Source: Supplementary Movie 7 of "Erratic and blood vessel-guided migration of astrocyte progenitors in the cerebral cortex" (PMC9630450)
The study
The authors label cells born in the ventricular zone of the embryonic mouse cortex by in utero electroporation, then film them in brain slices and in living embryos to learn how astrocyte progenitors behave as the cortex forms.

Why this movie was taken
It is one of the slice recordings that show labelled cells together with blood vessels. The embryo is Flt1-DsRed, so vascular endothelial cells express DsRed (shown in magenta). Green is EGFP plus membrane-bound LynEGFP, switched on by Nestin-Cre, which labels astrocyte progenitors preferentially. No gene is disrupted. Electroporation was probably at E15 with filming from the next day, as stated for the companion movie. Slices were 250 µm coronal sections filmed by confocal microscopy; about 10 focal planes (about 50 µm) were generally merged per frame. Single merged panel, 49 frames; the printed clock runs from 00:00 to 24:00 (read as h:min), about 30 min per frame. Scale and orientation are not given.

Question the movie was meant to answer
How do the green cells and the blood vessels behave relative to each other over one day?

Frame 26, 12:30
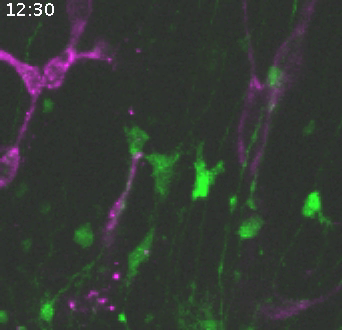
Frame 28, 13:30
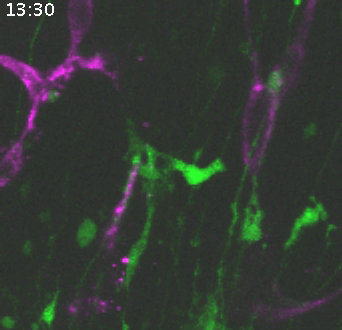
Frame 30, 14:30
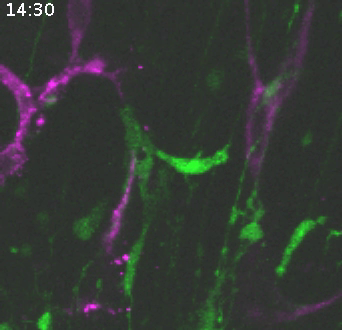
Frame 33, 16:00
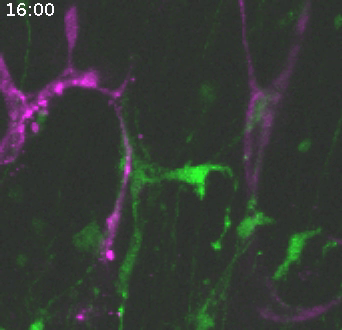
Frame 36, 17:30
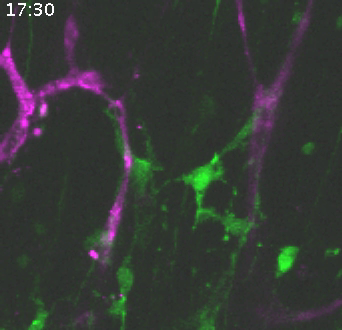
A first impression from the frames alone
Progenitor processes fill an endothelial gap before a sprout crosses it. Seen: the tip cell and the former fork cell gather at the short vessel's tip by 13:00-13:30. By 14:30 a broad labelled process points across the gap, while the stump's fine DsRed prong ends near it. DsRed becomes continuous by 15:30 and is a firm cord by 18:30. The stump had been shortening for hours, so the switch to growth coincides with the arrival of the processes. Inference: progenitors may supply a path, adhesion or a growth signal for anastomosis, reversing the usual picture of vessels guiding glia. The movie shows order only, and shared cues could explain it. Established: in other systems macrophages can act as bridging cells at vessel fusion, so a glial progenitor in that role would be notable.

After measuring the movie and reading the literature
Astrocyte progenitors half-fill a gap before vessels join
In one gap in one mouse brain slice, young astrocyte cells at the tip of a short blood vessel reached about halfway across before the two vessel ends joined, while the other vessel grew in from its own side, and the source paper already reports this kind of bridging.

What cannot be tested comes first: no cells were removed, no single planes are available, and no set of gaps was scored blind. This report describes one gap, and its cause stays open.

Two vessel ends face each other: a stump from the upper network and the tip of a short vessel below. Between 12:00 and 15:30 the gap closes with labelled progenitors present. The first reader saw this correctly, but 'fill the gap before a sprout crosses' is true of only half of it.

The DsRed ends were 91-102 px apart in frames 21-25, 50 px at frame 30 and 23 px at frame 31, and joined at frame 32-33. The gap had fluctuated earlier (81-116 px). Along the new cord green leads red by two to eight frames in the lower half; in the upper half red leads. Green was not exclusive to the path: in four of the six frames 25-30 some position shifted to the right held more. Green cannot have leaked into red.

The trigger is unclear. A labelled cell sat on the lower tip eight hours or more before anything crossed. The stump began to lengthen at frames 25-27 with green still 44-53 px away, about 26-32 um. Yet the labelled process itself lengthened at frame 25 and a second cell arrived at frames 26-27, so cause, consequence and shared cue all fit. DsRed puncta already lay in the gap, so an older track is possible.

Of four apparent joins looked at, Movie 6 is clearly green-first (by eye), this gap is half so, and Movie 16 has one with no labelled bridge. The right-hand gap is ambiguous: labelled processes reach most of the way by eye at frames 36-39, but DsRed had shortened the distance from 107 to 77-85 px before a continuous span was measured at both thresholds at frame 45. In Movie 5 labelled cells sit at a free end without fusion. Neither necessity nor sufficiency is shown.

The idea is the source paper's own: it says progenitors bridge vessels before a branch forms, suggests support of angiogenesis and draws the macrophage parallel. Its figure of this movie begins at about frame 34, after this gap has closed, so the event is an unplotted extra example. The authors report no significant vessel-density change after Cxcr4/7 or integrin disruption. NG2 glial bridges, with reduced branching in their absence, were printed in 2015; reduced branching after astroglial loss in 2012.

Verdict: real, partly as described, cause undecided, already covered by the source.

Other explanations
1. Progenitors guide or trigger anastomosis (about 25%; the authors' reading). For: Movie 6, labelled cell spans at frames 8-9, DsRed thread from frames 10-14 (by eye); in the right-hand gap thin labelled processes reach most of the way by eye at frames 36-39; loss of related glia reduces branching. Against: this gap was only half spanned; in the right-hand gap DsRed distance had already fallen from 107 px (frame 40) to 77-85 px (frame 44) before red plus green was continuous at both thresholds (frame 45), apart from one frame at the lower threshold (frame 35); the authors saw no significant vessel-density change after Cxcr4/7 or integrin b1 disruption and suggest untransfected cells may compensate; one apparent join without a labelled bridge.
2. Regrowth along an older track, such as an empty matrix sleeve or an unlabelled cell (about 20%). For: DsRed puncta lay in the gap from frame 1 and lined up below the stump in frames 10-25. Against: no matrix or macrophage label; the puncta move and may be debris.
3. Green and sprout at different depths, overlapping only in projection (about 5%). The cord persists from frame 33, which argues for a real vessel join but not for contact with green.

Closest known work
PMC9630450 (source; opened): nearest. Same movie, same claim, same macrophage analogy. Left as new: only one further, half-spanned example from the same film.
PMC4764555 (NG2 glia, eLife 2015; passages opened): NG2 glia at sprouting tip cells and fusion points and bridging neighbouring vessels in embryonic mouse cortex; absence reduces branching and connection. Differs: Nkx2.1-derived NG2 glia, bridges described from confocal images and not from time-lapse.
PMC3480497 (astroglia, PLoS One 2012; passages opened): reducing astroglia by hGFAP-cre orc3 deletion cuts branch points by about 43% at P5 and 57% at P7. Differs: postnatal, no single joining events.
Fantin et al. 2010 (Blood), macrophages as chaperones of anastomosis: not opened; known here only as cited in PMC4764555; not found by search.

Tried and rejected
Green leaking into red as the source of the cord: rejected, red under saturated green is about 0. Drift as the cause of closure: rejected, about 7 px against about 70 px. 'The arrival of the processes switches growth on': not supported as stated, since the first cell was at the tip 8 h or more earlier; but process lengthening at frame 25 and the second cell at frames 26-27 do coincide with it. Contact is sufficient: Movie 5 has labelled cells at the lower free end in frames 15-24 without fusion, but no partner vessel is near and the labelling system differs. A labelled bridge is necessary: Movie 16 has an apparent join at about frames 7-20 without one, but unlabelled progenitors, depth overlap and the CRISPR condition make this weak. A first background SD in a check (19.8) fell on a vessel and was replaced in a check.

